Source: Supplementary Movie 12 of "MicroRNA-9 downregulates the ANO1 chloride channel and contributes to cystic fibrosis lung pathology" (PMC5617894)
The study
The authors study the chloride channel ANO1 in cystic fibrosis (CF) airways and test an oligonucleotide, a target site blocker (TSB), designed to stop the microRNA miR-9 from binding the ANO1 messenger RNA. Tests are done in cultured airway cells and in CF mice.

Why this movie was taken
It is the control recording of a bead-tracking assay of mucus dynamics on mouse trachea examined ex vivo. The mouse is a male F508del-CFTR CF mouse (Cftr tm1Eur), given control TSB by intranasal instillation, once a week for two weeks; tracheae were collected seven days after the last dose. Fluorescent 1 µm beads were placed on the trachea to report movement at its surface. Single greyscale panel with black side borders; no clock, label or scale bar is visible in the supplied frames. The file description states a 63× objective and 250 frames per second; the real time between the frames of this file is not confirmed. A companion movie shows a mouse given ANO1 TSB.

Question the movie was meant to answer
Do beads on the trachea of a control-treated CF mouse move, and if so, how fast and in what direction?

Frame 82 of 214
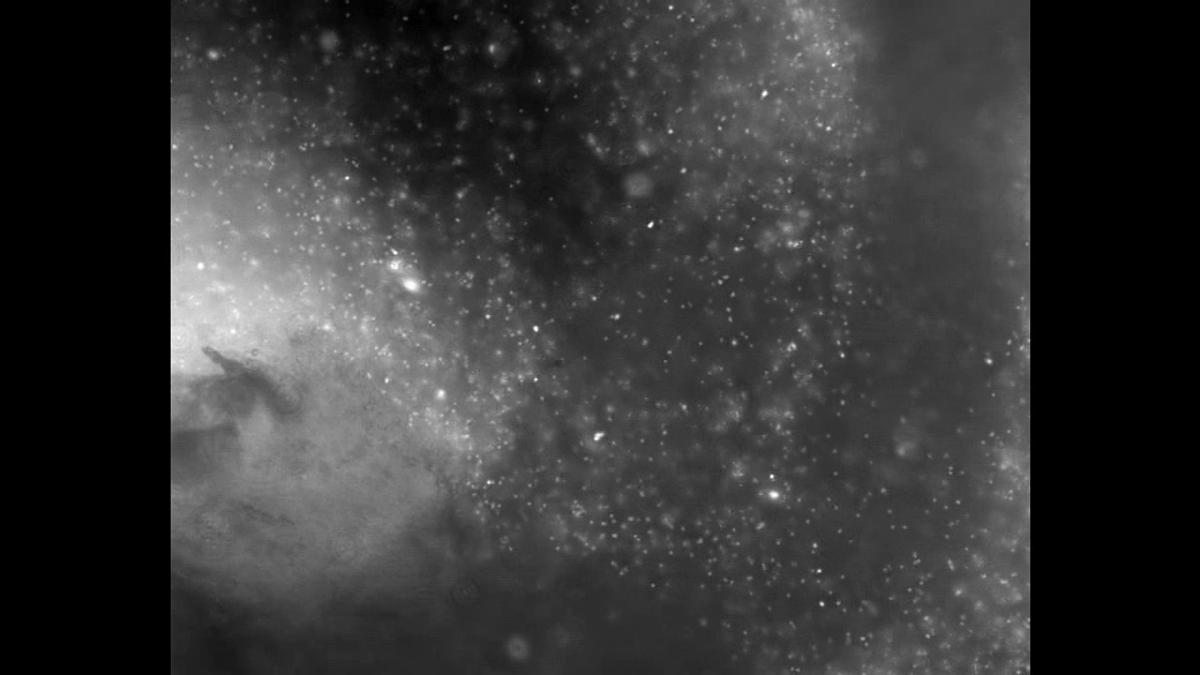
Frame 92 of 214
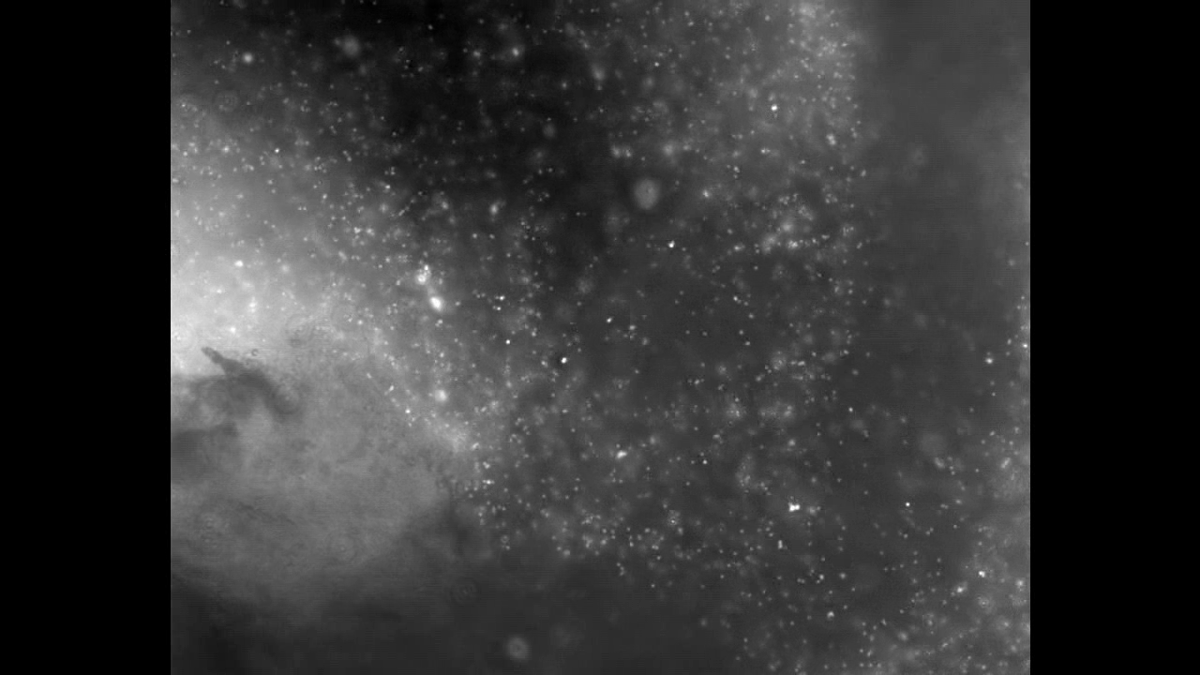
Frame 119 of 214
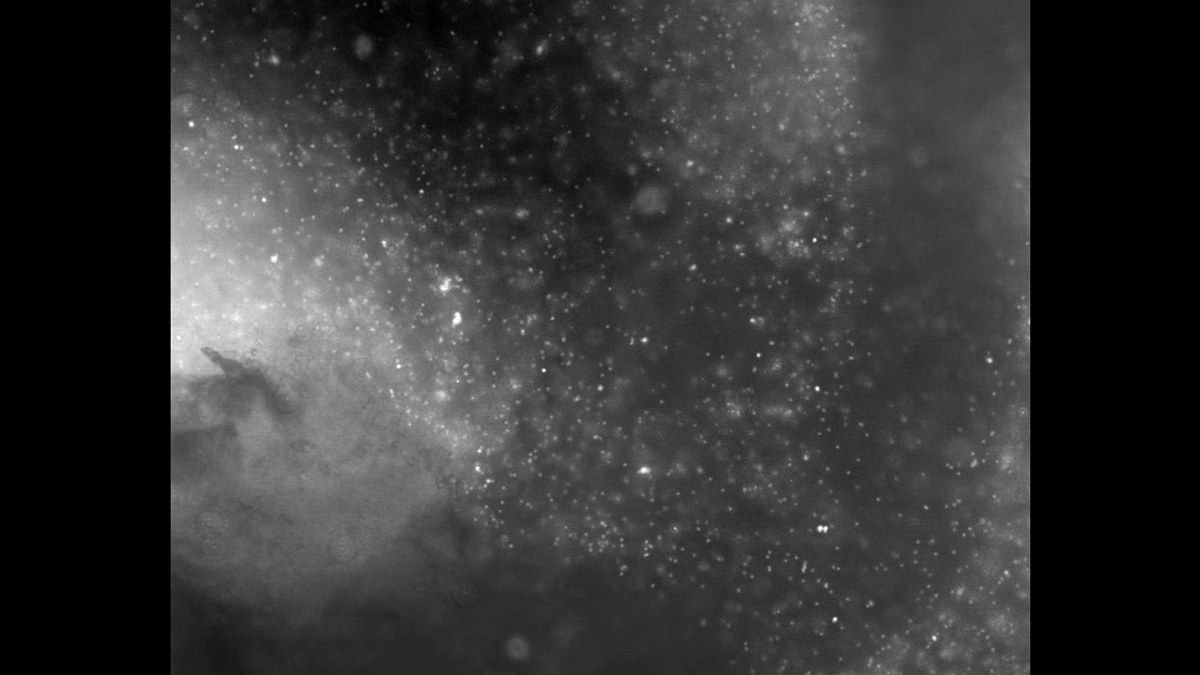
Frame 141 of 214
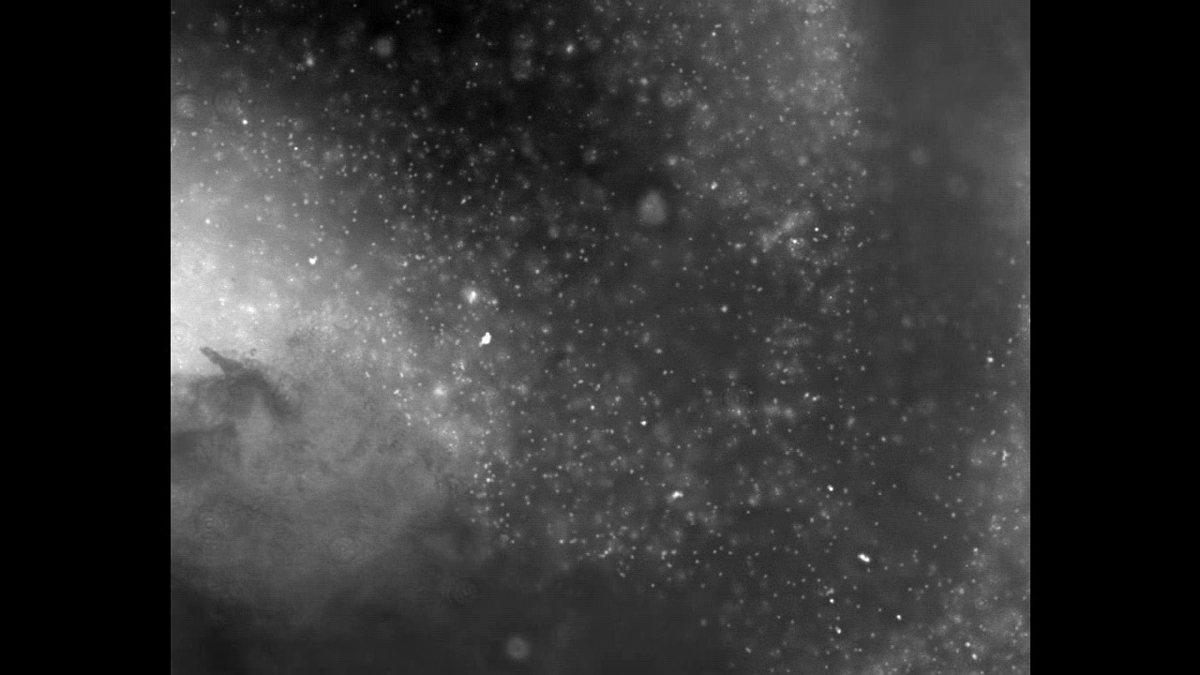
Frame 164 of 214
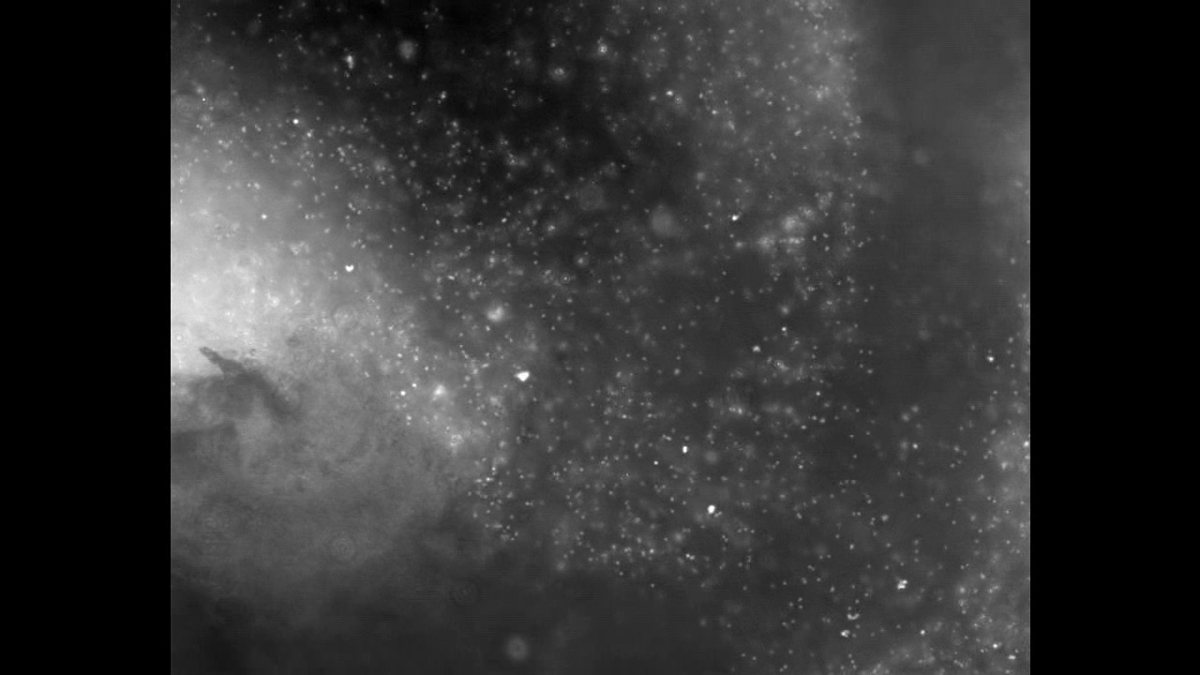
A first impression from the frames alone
Recoil is spatially graded, strongest upstream and weakest far downstream in the late recoils. Seen, as measured in the notes: in frames 179-183 upstream beads slip back most, the leading clump about half as far and downstream clumps only slightly. In 192-193 the far-downstream beads again join in least, and in 62-63 the far-downstream clump recoils less than the pair. Yet total travel of the widely spaced clumps is similar over the movie. Inference: forward drive and return force may have different spatial sources, for example an elastic anchor upstream. Uniform bath rocking would not by itself predict this grading, but a changing channel depth could produce it.

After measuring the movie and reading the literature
Backward slips mostly mirror the forward flow pattern
On one cystic fibrosis mouse windpipe, floating beads slip back further upstream mostly because fluid moves faster there in both directions; 5 of 16 slips, all late, are extra strong upstream, but 7 of 16 lean the other way, so no fixed upstream pull is shown.

What counts against a simple answer comes first: the backward slips are not all exact reversals of the forward flow, and nothing here tests what drives them.

Beads over this control-treated CF mouse trachea drift right and down around a bulge of tissue and now and then slip back. The slips are real: beads stuck to the tissue never step more than 0.19 px, while mobile ones jump back 8-9 px in one frame. In raw pixels upstream beads usually slip further: about 20 against 8 px in 94-96, 9 against 3 px in 179-183.

Forward motion is graded too. Before frame 94 upstream beads had advanced 47 px and the farthest downstream ones 25. I took the flow pattern from forward steps only and used it to predict the backward steps of other beads. It explained 91.3% of the variance over 31 backward steps, with 5.6% noise. So most of the grading is one flow run backward, close to the result the first reader said would refute the idea.

The remainder, about 3%, is structured. Comparing each bead's slip with its own forward motion, 5 of 16 slip episodes are extra strong upstream (94-96, 126, 153, 179-183, 192), 7 of 16 are extra strong downstream (20-23, 42-43, 62, 64, 68-69, 106, 175), and 4 of 16 are compatible with a mirror. Large forward steps vary much less (0.86-1.24 around 1.00, 39 steps). The reader's late examples therefore hold, strongly at 179-183 and mildly at 192; the example at 62 does not. All 5 upstream cases fall after frame 90 (5 of 8 late, 0 of 8 early), a pattern noticed afterwards. My earlier pooled tests showed no grading because opposite episodes cancel.

This partly supports the reader's idea that forward and return motion need not share one spatial source. It does not support a fixed upstream anchor, because the end that slips most changes from slip to slip. A variable push from the bath, pressure or mucus added to forward transport would fit; that is inference. Real frame times, bead depth and bath state are unknown.

None of the 3 other bead movies shows a slip, at coarser sampling, so the claim covers one recording. The paper plots only tracks and mean speeds. The nearest paper I opened reports abrupt recoil in CF pigs, ascribed to strands held in gland ducts. What is left as new is the bead-by-bead comparison of slip and advance.

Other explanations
(1) Fixed upstream elastic anchor. For: 5 of 8 late episodes have extra upstream grading against 0 of 8 early; 179-183 is strong (0.31); CF recoil is known in pigs. Against: 7 of 16 episodes lean the other way, two of them late (106, 175), so no single origin. About 8%.
(2) A second, variable drive or an end-to-end phase lag at reversal as the main cause of the LATE excess. For: reproducible second mode; frames 56 and 94 show one end turning first. Against: lag correlation falls from -0.33 to -0.18 without those two frames. About 17% as main cause of the grading.
(3) Changing channel depth: predicts equal grading in both directions, like the main explanation; depth not measured.
(4) Artefact: stage shift excluded; linking bias checked by a prediction-free method whose peaks are weak; dropped or unequal frames cannot be excluded but would not make the pattern change sign. About 5%.

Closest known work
Nearest opened: PMC9060506 (passages): in CF pigs microdisks advance, then abruptly recoil toward their start, ascribed to elastic mucus strands held in submucosal gland ducts and largely abolished by a reducing agent. Same: CF airway, abrupt return. Differs: pig in vivo, centimetre scale; no comparison of recoil and advance maps in the passages read. Left as new: only the bead-by-bead comparison, in one mouse recording.
PMC13345036 (opened): no match for recoil, retrograde or backward. Abstracts only, not opened: PMC9453173 (CF pig recoil restated), PMC5510807 and PMC5510810 (beads in cilia-driven flow), PMC5799192 (mucus swirls). Seven searches found no mapped recoil-against-advance comparison.

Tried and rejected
Whole-field nearest-neighbour and pair-histogram motion: diluted by slow beads. First pooled tests (recoil gradient -0.009, CI -0.091 to 0.067; Wilcoxon p 0.69, 30 steps; gain ratio 0.99-1.13 over 1,217 tracks) found no grading, but pooling cancels opposite episodes and the main mode included the recoils; a check replaces them. Measurements against my reading: the per-event correlation of recoil/advance ratio with streamwise position was negative (extra upstream) in 7 of 8 events, -0.15 to -0.48; those windows mixed recoils into the advances. With advance steps only it became 6 of 16 below 1, 5 with CI excluding 1. A check returned no output.

